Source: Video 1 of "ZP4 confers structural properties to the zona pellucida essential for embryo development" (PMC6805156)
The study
The authors used CRISPR to make rabbits lacking ZP4, one of the four proteins of the rabbit zona pellucida (ZP), the glycoprotein shell around the oocyte and early embryo. They compare wild-type (WT) and ZP4 knock-out (KO) females to ask what ZP4 does in the zona, in fertility and in early development.

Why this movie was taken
To watch the zona under mechanical pressure from a blunt micromanipulation pipette. The upper embryo, labelled WT, has a zona containing ZP4; the lower embryo, labelled KO, has a zona made without ZP4. The genotype label refers to the mother that made the zona. Images are transmitted light, with no fluorescent marker. The blunt tool appears to be the thin one coming from the right; the wider glass pipette on the left is not described. It is not stated whether the two halves were recorded together. Exact embryo age, frame interval and scale are not given. This is a qualitative test; no force was measured.

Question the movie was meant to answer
How does each zona, and the embryo inside it, respond when pressed and released with a blunt pipette?

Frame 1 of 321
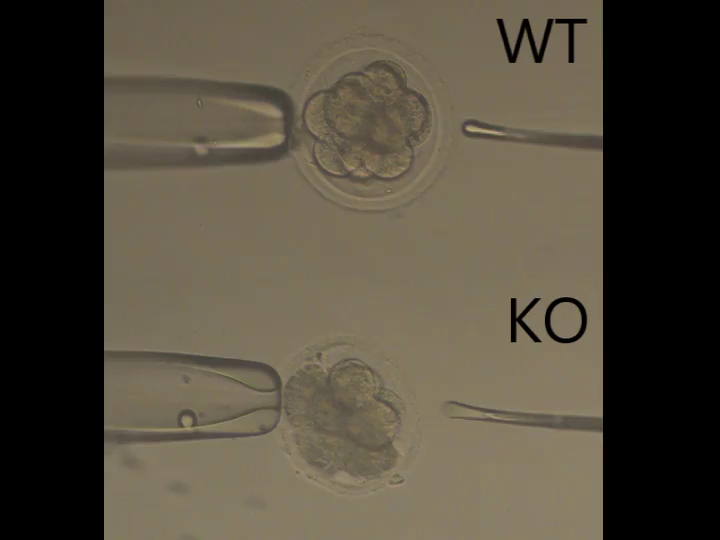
Each embryo is a cleaving rabbit conceptus, a cluster of blastomeres enclosed in the zona pellucida, a shell laid down in the ovary while the oocyte grows; in rabbits the surrounding granulosa cells make some zona protein as well as the oocyte (PMC8005149). In mammals generally, ZP proteins polymerise through their ZP domains into cross-linked filaments. This porous but elastic matrix binds sperm, then holds the loosely attached blastomeres together and shields them on the way down the oviduct. The embryo does not rebuild the shell, so the mother's genotype sets its composition: the KO zona must be assembled from the remaining ZP proteins. The blunt tool will ask whether a matrix lacking ZP4 still resists load and springs back.

Neither zona is being pressed yet, as the tool stands clear of both; the wide pipette probably steadies each embryo by suction. The WT zona holds a nearly circular, thick-walled shape with a crisp inner border, and a fluid-filled perivitelline space separates it from many rounded, uncompacted blastomeres. The KO zona is fainter, with a less regular outline and an inner border too indistinct to read its thickness, and its blastomeres lie close against it on the holding side, some with indistinct borders. That fits a sparser or more pliable matrix, but focus, suction or embryo condition could contribute, and resting shape alone cannot show stiffness.

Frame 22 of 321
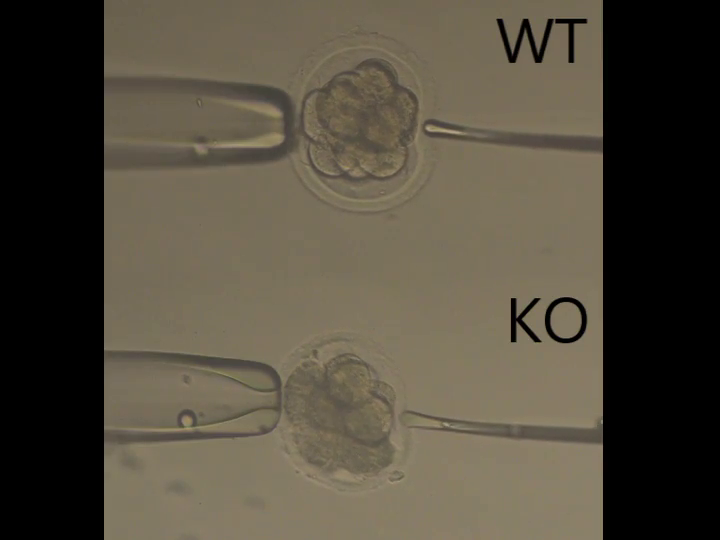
Both zonas are now taking load and giving way without rupturing, each squeezed between the blunt tool and the holding pipette. The WT shell was met first and has been pushed further: it is shorter along the axis of pressing, and its tool-facing side is flattened over a wide stretch, with the inner border still a continuous line. That broad bend suggests a coherent cross-linked matrix spreading the load around the wall. The perivitelline gap under the tool has narrowed, and the blastomere cluster is slightly narrower and shifted toward the holding side, so force probably reaches the cells through fluid and then the wall.

The KO zona was reached only near the end of this interval. Its tool-facing wall has moved in toward the blastomeres, which shift slightly but stay intact. Because contact time, depth and force differ, this early indentation does not yet show that the KO matrix is softer; deeper pressing and recoil will be more telling.

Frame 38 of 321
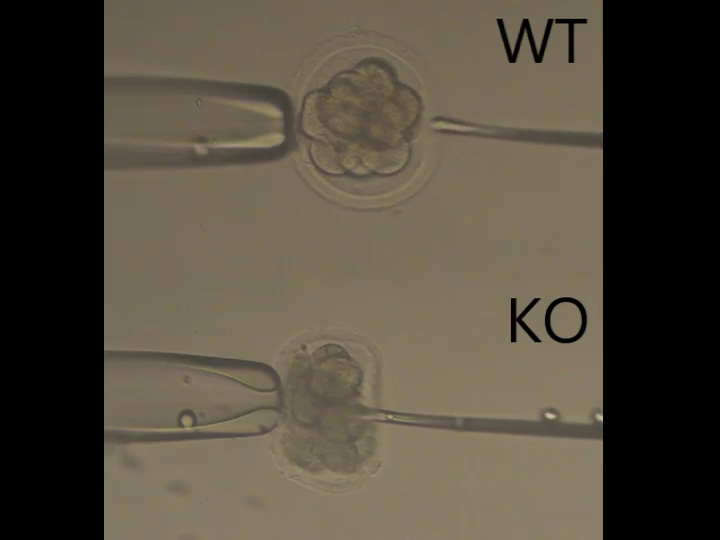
The two zonas are now in opposite phases: the WT shell is springing back, while the KO shell is being driven into its deepest deformation so far. The WT wall took a little more pressing, then, as the tool backed off late in the interval, its pressed side rounded out again and the blastomeres moved back toward the tool. Such prompt recovery suggests mainly elastic storage, with cross-linked filaments strained but not visibly broken or rearranged.

The KO zona yields steadily to an advancing tip, shortening along the pressing axis, flattening on the tool side and bulging beside the holding pipette. The tip now lies within the zona's outline, pushing in the middle of the cell cluster, so the blastomeres are deformed directly. The wall probably folds inward around it; no tear is visible, but the overlap prevents ruling out a puncture. The KO matrix looks compliant, yet it was also pushed much farther than WT, so its recoil remains the test.

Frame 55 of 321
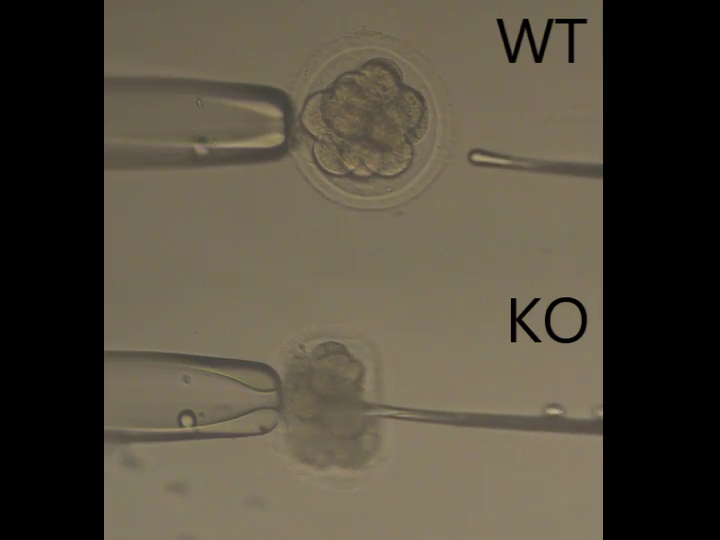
The WT zona has completed its recoil. Its flattened side rounds out within the first frames after the tool withdraws, the perivitelline gap there reopens, and the nearly circular shape then holds steady with no visible dent. That extends the earlier case for elastic storage: strained ZP filaments probably pulled the wall back while fluid flowed into the regained space. The blastomeres keep their rounded borders, so this squeeze caused no obvious damage.

The KO zona stays loaded. It shortens slightly further as the tool advances to its deepest point, then its tool-facing wall follows the tip outward a little as pressure eases, and the bulge beside the holding pipette shrinks. This small rebound suggests the matrix without ZP4 retains some elasticity, although displaced cells and fluid could also push the wall outward. The tip still overlaps the embryo, and late focus drift blurs the blastomeres, so neither puncture nor cell damage can be judged. Full recoil remains untested.

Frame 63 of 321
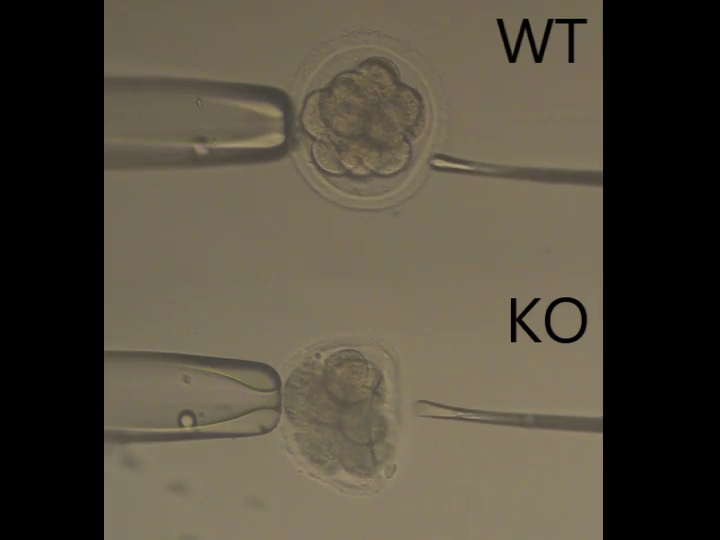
The KO zona is now unloaded but recovers only partway. As the tool backs out, the tool-facing wall moves outward quickly at first, then nearly stops. The tip parts from the wall, yet that side stays broadly flat and the embryo keeps a D-shaped profile. WT rounded out within the first frames of release, so the KO matrix probably stores less elastic energy or relaxes more slowly. Fewer or weaker links between filaments could explain that, but it is a guess: ZP1 is the protein known to cross-link ZP filaments covalently, and what ZP4 adds is unsettled (PMC6626044). The KO shell was also pressed deeper and longer, and suction may add to the distortion, so lasting deformation is not yet shown.

No gap appears in the KO wall where the tip sat and no blastomere escapes, which favours infolding over puncture. Returning focus shows blastomeres with distinct borders, arguing against gross lysis, though subtler damage remains possible.

The WT zona meets the tool again, and its near side and the adjacent blastomeres begin to shift slightly inward, starting a second loading from its recovered round shape.

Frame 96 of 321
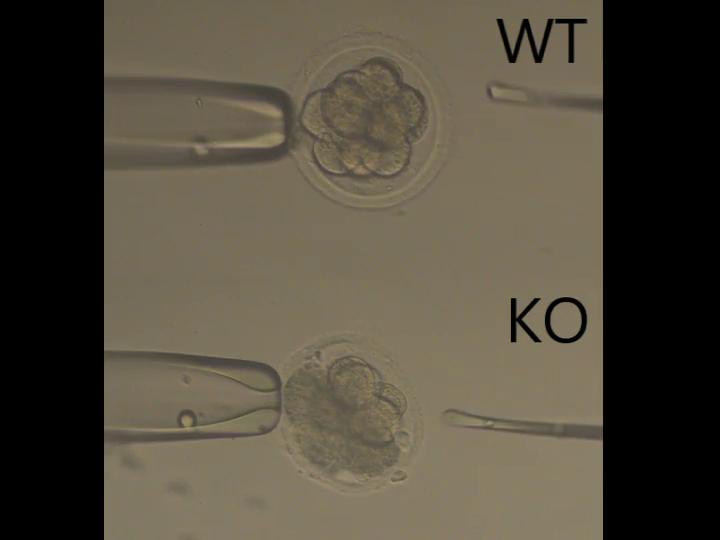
The KO zona keeps recovering without any tool contact, so its shape memory is delayed rather than lost. Its tool-facing side looks flat for about 20 frames after the first fast rebound, but it is creeping outward all the while; then it swings out over about four frames and settles into a slightly oval outline. This revises the earlier impression of recovery only partway. A wall without ZP4 probably stores enough elastic energy to reopen, but weakly or slowly; a flattened or infolded wall may have popped out late, and rebounding blastomeres, fluid inflow or changing suction could have helped. The blastomeres spread back toward the released side and some regain rounded outlines, although those near the holding pipette remain indistinct. As the wall swings out, a pale body held between the cells and the wall rounds up into a distinct sphere; it could be a polar body or a cell fragment that had been squashed flat.

The WT zona dents locally under its second, off-centre press, pushing the adjacent blastomeres inward, and is smoothly round again soon after the tool leaves. That repeatability supports a resilient cross-linked network. The slower KO return is consistent with ZP4 contributing to that resilience, but its deeper, longer compression still confounds the comparison.

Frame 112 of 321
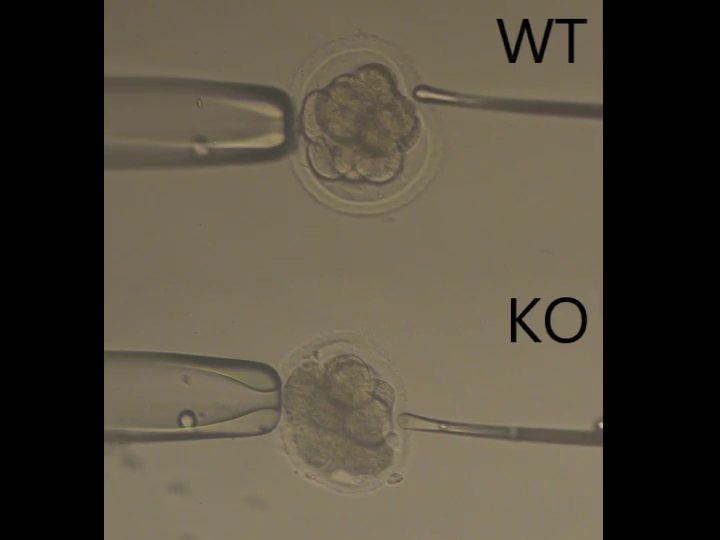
Both zonas are being loaded again, WT for the third time and KO for the second, and this time contact begins at nearly the same moment. The KO shell holds its slightly oval outline until the tool arrives, so its delayed recovery had settled. It then shortens along the pressing axis and flattens broadly on the tool side, carrying the nearest blastomeres inward toward the holding pipette.

The WT zona dents more locally under its off-centre tip, while the wall away from the tip stays rounded. The perivitelline gap there nearly closes, the adjacent blastomeres are pushed inward, and the whole embryo shifts slightly away from the tip, which relieves some load. Fluid probably moves to the unpressed side.

The WT wall has moved inward at least as far as the KO wall, so indentation alone does not show a softer KO matrix. Neither shell visibly tears; release from these shallower, better-matched presses should test recoil more fairly, although force remains unknown.

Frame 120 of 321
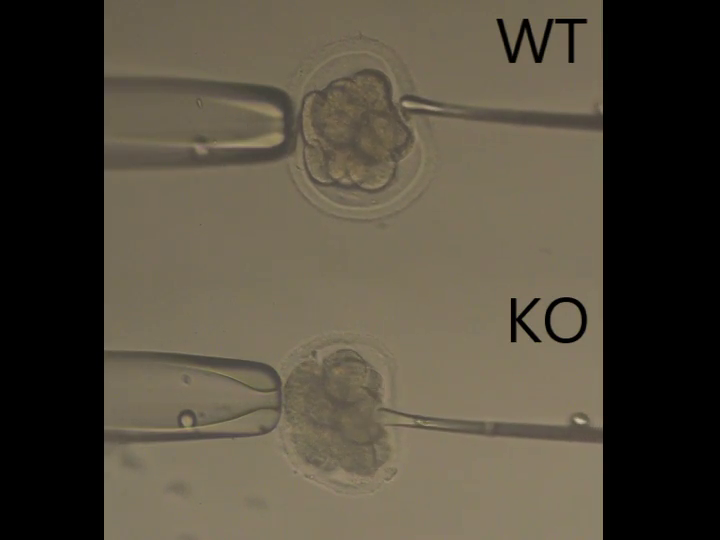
Both zonas are still being loaded, and the strain in each is now reaching the cells. The WT shell dents further under the off-centre tip, and the neighbouring blastomeres form a concave notch facing it. Away from the tip the wall keeps its smooth curve and a clear perivitelline gap, so the cross-linked matrix probably confines the bend while fluid shifts to the unpressed side. The embryo also slides slightly along the holding pipette, so not all of the push becomes wall deformation.

The KO zona yields steadily and farther over this interval. Its broad flattening has deepened into a local hollow: the tip lies inside the shell's tool-side edge and indents the blastomeres, which crowd toward the holding pipette. Their blurred borders could reflect compression or focus. Infolding again seems likely, since no tear or escaping cell is visible. The tip has gone at least as far into the WT outline as into the KO one, close to a third of the resting width in each, so deep bending by itself still does not mark the KO shell as softer. The KO cells are deformed at a similar tool travel partly because they lie closer to their wall.

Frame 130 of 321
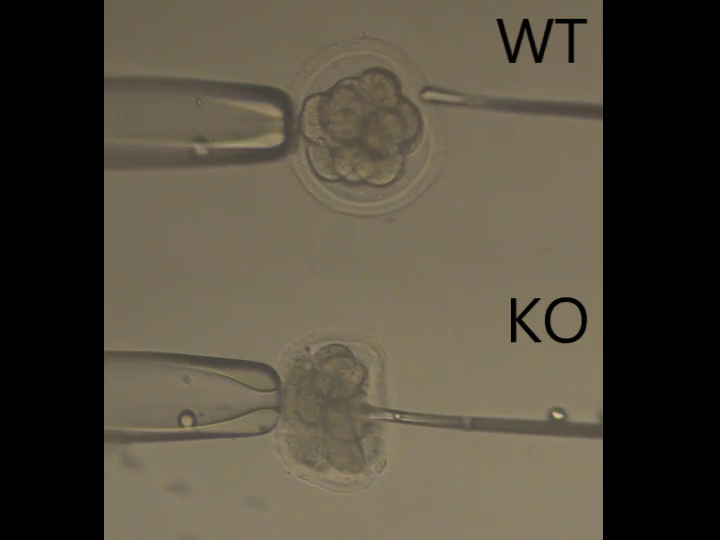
The WT zona holds its local dent while loaded, then recoils as the tool retreats late in the interval. The inner wall sweeps outward, the notch in the blastomeres disappears within a few frames, and the cells regain rounded, distinct borders as the embryo slides back along the holding pipette. Recovery from this third press probably reflects elastic filaments straightening while perivitelline fluid returns and the cells' own cortical tension rounds them up. The tip still overlaps the wall's outer edge, so final recovery remains to be seen.

The KO zona is still being driven inward by a steadily advancing tool. It shortens further and its tool-facing side becomes straighter, but the blastomeres retreat more than the outline does, opening a gap on either side of the tip. A tapered contour around the tip suggests that a funnel of infolded wall pushes the cells, although puncture cannot be excluded. This strain is again deeper than WT's, so the two releases will not be matched.

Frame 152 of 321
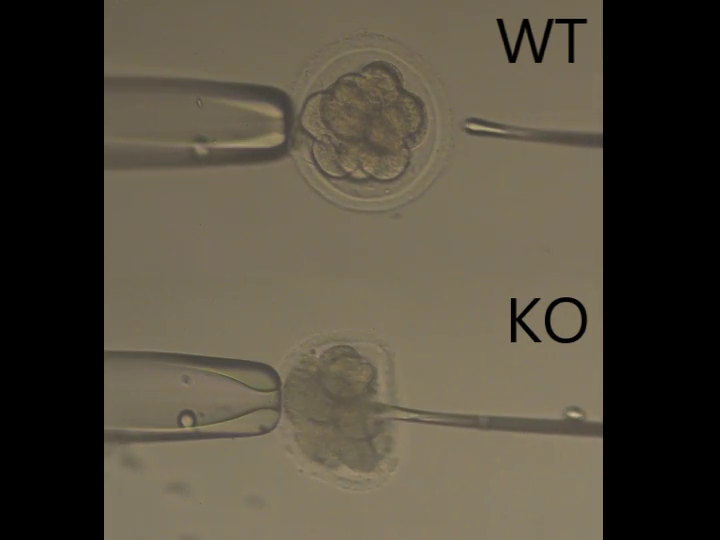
The WT zona completes its third recovery, settling the uncertainty left when the tip still overlapped its edge. It is smoothly round within a few frames of the tool clearing it, the perivitelline gap is open again, and its blastomeres keep distinct, rounded borders. It then holds that shape while the tool moves to a new position, so repeated bending leaves no visible dent or fatigue in the cross-linked matrix.

The KO zona stays compressed under a nearly stationary tool for most of the interval, with little change in outline or cell position. Any slow creep is therefore too small to see, although stress could still relax invisibly. When the tool starts backing out near the end, the tool-facing wall and blastomeres follow partway and the bulge beside the holding pipette shrinks. The matrix without ZP4 is thus probably still partly elastic, helped by displaced fluid and cells. The flat, D-shaped profile returns, but the tip still overlaps the wall, so recoil cannot yet be judged.

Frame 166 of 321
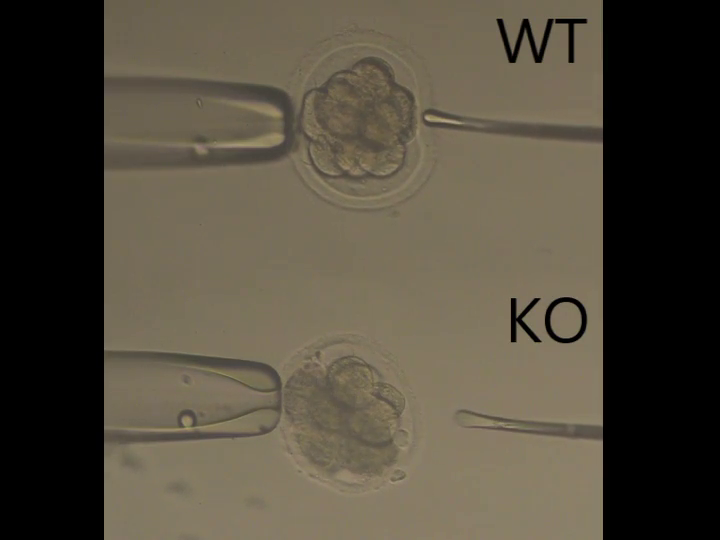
The KO zona repeats its two-stage recovery, so delayed return is not a one-off in this embryo, although the slow stage lasts only about ten frames, roughly half as long as before. As the tool backs out, the tool-facing wall follows quickly, then only creeps outward, keeping the flat, D-shaped profile after the tip is clear. Late in the interval it swings outward to a slightly oval outline. Slow creep followed by a faster swing suggests a pliable wall that sits near a flattened state until stored strain, fluid inflow and rebounding cells push it back out. The wall shows no gap after the tip leaves, again favouring infolding over puncture. Blastomeres on the released side round up, and so does the pale body between them and the wall, which behaves like a membrane-bounded polar body or cell fragment that is squashed and released; its origin is unclear. A second, irregular particle sits on the shell's outer surface and was there before any pressing, so it is not a product of this load.

The WT zona is loaded a fourth time: its near wall flattens, the perivitelline gap there nearly closes and the adjacent blastomeres shift slightly inward. WT has shown no such delay on release, consistent with ZP4 aiding resilience, though KO's longer, deeper press still confounds this.

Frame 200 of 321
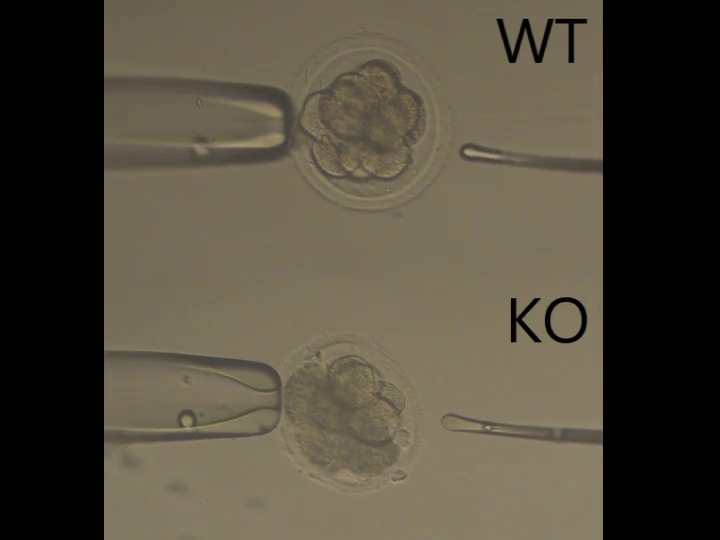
The WT zona goes through a fourth load-and-release cycle and again recovers without visible fatigue. The tip deepens the dent until the wall curves inward around it, closing the local perivitelline gap and pushing the nearest blastomeres toward the holding pipette, while the wall farther away keeps its curve. As the tool retreats, the wall and cells follow it outward. The shell is nearly circular, with its gap reopened, by the time the tip is well clear, and then stays that way. This supports reversible straining of the cross-linked filaments, with returning fluid and blastomere tension helping the cells regain rounded borders.

The KO zona stays unloaded and holds its slightly oval outline while the tool moves nearby without visibly denting it. Its late outward swing has therefore reached a stable resting shape, with no further rounding. The pale body between cells and wall stays put and does not grow, so nothing suggests that the cells are leaking, though its origin remains unclear.

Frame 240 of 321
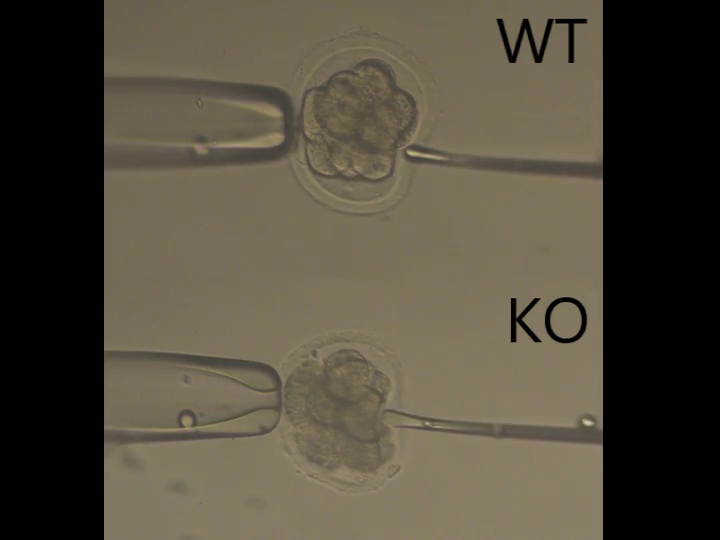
Both zonas rest until late in the interval, then take load almost together, the fifth press for WT and the third for KO. Until contact, WT stays nearly circular and KO slightly oval, so neither resting shape drifts further.

The WT wall folds sharply around the off-centre tip, closing the perivitelline gap there and pushing a notch into the blastomeres. The rest of the wall stays curved with the gap open below the tip, so fluid has probably moved aside, and the cells nearest the holding pipette flatten. Strong local bending without a visible tear shows that a resilient zona can also be quite flexible.

The KO zona shortens and flattens broadly, while its tip also indents the cells, probably through infolded wall. One small body moves inward with the wall, suggesting that it lies against it.

Tip travel is now similar, with WT's at least as deep, so depth alone does not mark KO as softer. Release should give a fairer comparison of recoil, although contact site and force still differ.

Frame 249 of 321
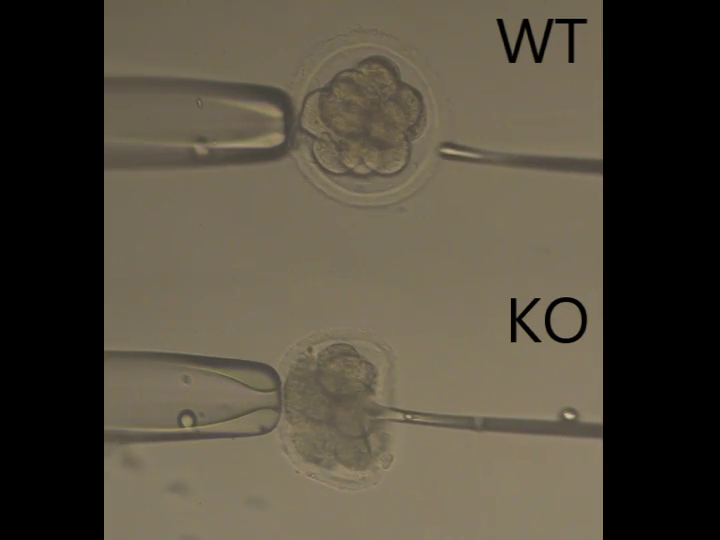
The WT zona recoils from its fifth press almost as soon as load falls. It stays folded for most of the interval, eases slightly, then sweeps outward in the last few frames as the tool retreats. The shell is nearly circular again and the perivitelline gap has reopened, although the tip still overlaps its outer edge. Strained ZP filaments probably straighten and draw the wall out while fluid refills the gap. The blastomere notch is gone, and cells flattened on the holding side separate into distinct outlines, as expected if intact cortical tension is rounding them up.

The KO zona is still being pushed inward. Its tool-facing side straightens, and the blastomeres retreat somewhat farther than the outline, with blurred borders around the tip. The small body again moves in with the wall. Infolding remains likelier than puncture, as no tear or escaping cell is visible. My hope for a fairer recoil comparison no longer holds, because KO is now loaded deeper and longer than before WT was released.

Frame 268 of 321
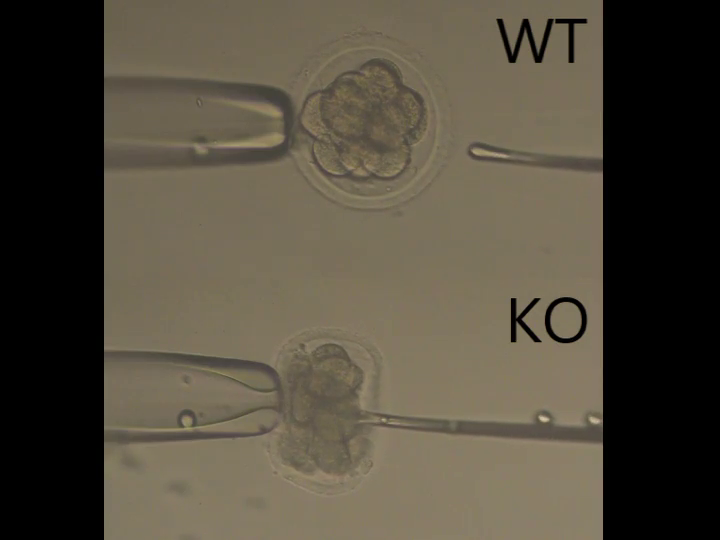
The WT zona finishes its fifth recovery: once the tool clears it, the shell stays nearly circular with an open perivitelline gap and rounded, distinct blastomeres. This fold, like the earlier ones, has therefore left no visible set in the wall, extending the case for reversible straining of its cross-linked filaments.

The KO zona is still being loaded, and it yields gradually as the advancing tool slows. It shortens along the pressing axis, lengthens slightly across it and bulges back around the holding pipette, as expected of a pliable shell redistributing nearly constant contents. The blastomeres are squeezed into a narrow band with a waist at the tip, while fluid space remains between cells and wall on the tool side above it. Force thus probably reaches the cells locally through infolded wall, although puncture still cannot be excluded. Several cell borders remain visible and no cell escapes, arguing against gross lysis. This deeper, longer press cannot establish lower stiffness, and KO recoil remains untested in this cycle.

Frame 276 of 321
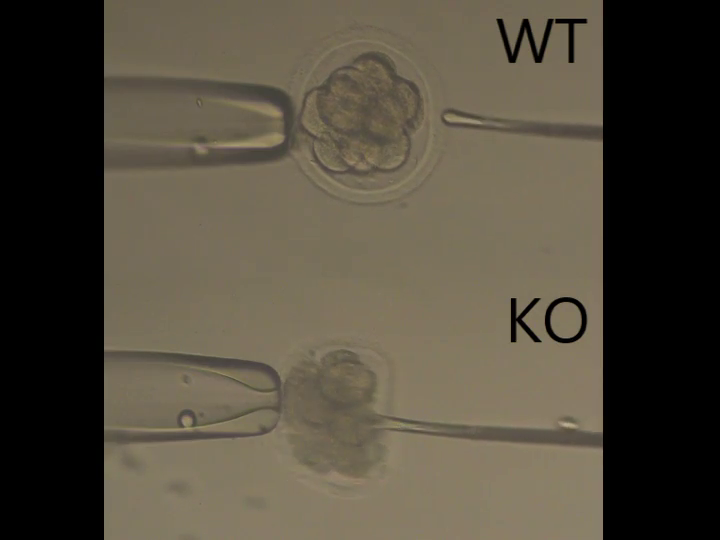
The KO zona begins to unload late in the interval, and its first response is again a prompt but partial rebound. While the tool is almost stationary the wall barely changes. As the tip then backs out, the tool-facing wall and blastomeres follow it, and the bulge around the holding pipette shrinks. The shell shortens slightly across the pressing axis but hardly widens along it, so much of this outward movement is the whole embryo easing back rather than the flattened wall reopening. Some strain is probably stored in the matrix without ZP4, with squeezed cells and displaced fluid also pushing outward. The tool side remains flat and the tip still overlaps it, so the delayed second stage seen before is not yet tested. Focus drift blurs the cells, preventing a judgement on damage.

The WT zona stays nearly circular as the tool returns to its outer edge. The embryo shifts slightly, probably nudged by the tip, but there is no clear dent.

